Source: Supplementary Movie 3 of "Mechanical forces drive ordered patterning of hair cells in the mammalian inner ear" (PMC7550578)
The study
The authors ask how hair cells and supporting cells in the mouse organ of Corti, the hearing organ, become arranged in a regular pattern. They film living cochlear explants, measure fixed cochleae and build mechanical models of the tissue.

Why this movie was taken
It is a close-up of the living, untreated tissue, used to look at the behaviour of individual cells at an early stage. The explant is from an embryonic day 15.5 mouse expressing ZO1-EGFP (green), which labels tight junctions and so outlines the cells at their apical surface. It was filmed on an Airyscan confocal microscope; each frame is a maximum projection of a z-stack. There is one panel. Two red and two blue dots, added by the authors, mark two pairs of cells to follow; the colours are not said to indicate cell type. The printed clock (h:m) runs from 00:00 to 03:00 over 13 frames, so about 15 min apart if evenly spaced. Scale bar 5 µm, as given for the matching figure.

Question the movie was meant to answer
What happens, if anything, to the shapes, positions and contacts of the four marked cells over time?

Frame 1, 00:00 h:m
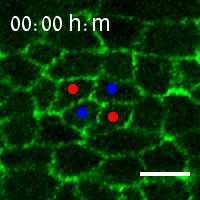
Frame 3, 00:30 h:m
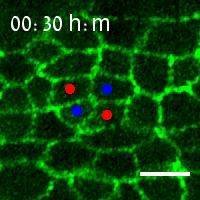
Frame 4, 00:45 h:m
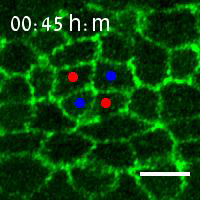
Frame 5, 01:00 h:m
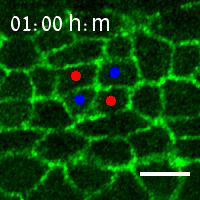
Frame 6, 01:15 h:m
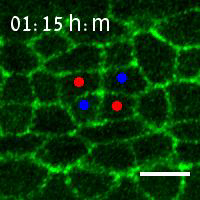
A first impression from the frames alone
The marked rows themselves shear, in the sense that would drive this exchange. Seen, using the authors' dots as approximate cell centres: each upper marked cell moves along the row relative to the cell below it. The shift is about 1.2 µm for upper red versus lower blue and about 2 µm for upper blue versus lower red, in the same direction in both columns. The rows farther below slip the same way by a larger amount. This corrects my earlier statement that shear lies only beside the marked rows. Geometry: simple shear of this sense stretches the blue-blue diagonal and compresses the red-red diagonal, which is the exchange observed. Inference: tissue shear may bias which way the four-way vertex resolves, rather than the shared junction acting alone. Dot placement and elongation of the upper blue cell contribute to the measured shift, and one event cannot show cause.

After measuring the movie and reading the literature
Row sliding matches direction of cell neighbour swap
In one recording of the developing mouse hearing organ, the rows holding four marked cells slide past each other in the direction that fits their neighbour swap; the sliding is already in the source paper, and a weak lean the same way among 72 automatically found contact changes (42 of 72) does not show that sliding causes the swaps.

Stated first: cause is untested. No cut between rows, no independent explant and no measure of local shear before each swap was available.

The four marked cells change neighbours. The two blue cells touch at first and have parted by 1 h 15 min; the two red cells then meet (Fig 2d). The first reader noticed that the upper marked cells also slide right over the lower ones, in the sense that fits this swap.

That slide is seen. The authors' dots give 1.1 and 2.0 µm over 3 h; segmented centroids give 1.0 and 1.2 µm. It drops to about 0.5 µm when one more cell per row is included, so its size is uncertain. Rows below slip by 3-4 µm. Leaving out the four cells, eight neighbours give shear of 0.34 with a stretch axis at 31°, near the blue-blue axis at 38°; the six nearest give 0.18. Two parts of the note need correcting: the red-red distance does not clearly shorten, because the cells also enlarge and widen, and the row above moves slightly the other way.

Movie 3 is a crop of Movie 1, frames 6-18. The shear is therefore the one plotted in Fig 2a-c, with a second explant in Fig S3a. The abstract already says shear coordinates intercalation. Whether swaps are oriented by shear was not found in the parts read; Methods describe counting only.

I counted this in Movie 1. In the outer hair cell band 42 of 72 contact changes agree with the shear: gained 24/38, lost only 18/34, which is chance by count. Weighted by angle, p=0.012; nine settings give 0.001 to 0.068. Agreement is 23/32 where displacement changes with height, 12/25 on the plateau and 9/20 in the nearly unsheared band. By eye, several of 12 sampled events sat near four-way vertices and were unclear.

No second recording repeats it. Movie 7 is also from Movie 1; Movie 4 shows no shear distinct from zero; Movie 5 is unusable.

Cause stays open. Swaps of this kind are partly what row sliding is, as discussed for the fly wing (PMC4574473), and most of the fitted shear comes after the blue contact is lost.

Verdict: the sense of the slide is real in this one exchange, its size uncertain; the tissue shear is in the source paper; what is left as new is a weak orientation count in one recording.

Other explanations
(1) Kinematic identity: when rows slide, exchanges of this orientation are part of the sliding, so agreement says nothing on cause. For: geometry; most shear follows contact loss; orientation bias strongest where the gradient lies, which this rival also predicts. Against: the surroundings also shear with the four cells left out, though that does not give a cause. About 0.45.
(2) Junction-driven T1, with the apparent slip produced by it. For: slip falls to 0.5 µm with row neighbours included, nearest neighbours give only -0.18, and the quartet widens along the row. Against: eight neighbours give -0.34 and rows below slip 2.9-4.3 µm. About 0.15.
(3) Growth and widening of the marked cells. For: areas rise by about 24-60% and upper blue moves right most. Against: it does not by itself move left-hand upper red right relative to lower blue. Contributory; about 0.05 as the whole story.
(4) Artefact: drift, dot placement, tilt, projection, segmentation. Drift cancels in relative measures; dots and centroids agree in sign; Movie 1 gives a similar profile, but from the same recording. About 0.05 for sign; size is affected.

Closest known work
Nearest opened: PMC7550578 (source): same recording, same shear, same exchange; says shear coordinates intercalation, does not measure exchange orientation in what was read. PMC4574473 (Drosophila pupal wing, opened at passages): decomposes tissue shear into T1 orientation and cell shape, says cells typically engage in T1s when rows slide, tests stress by severing, and shows T1s can run opposite to tissue shear. Same principle, different tissue. Left as new: only a weak count of exchange orientation against shear in one cochlear recording. Not opened, search openings only: PMC8942949, PMC11658770, PMC11806038. Cochlear searches listed no other paper on exchange orientation in the cochlea.

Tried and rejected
Movie 5 as a second exchange: blue-blue 73.6 to 96 px, red-red 91.6 to 97.9; 8-12 tracked cells show mostly stretch (dux/dx 0.10-0.25) in a tilted tissue; not used. Movie 7 as an independent case: same recording as Movie 1. Movie 4: shear not distinct from zero. Band y385-470 as an unsheared control: rejected, displacement falls by about 18 px there; its difference was 0.12, 0.19 and 0.82 in three windows with 6-10 events of each kind. Permuting lost against gained as independent was replaced by a cluster sign-flip, since one exchange gives a linked pair. No synthetic-warp control was run; the detector did find the marked exchange in Movie 1 (lost 38°, gained 148°).

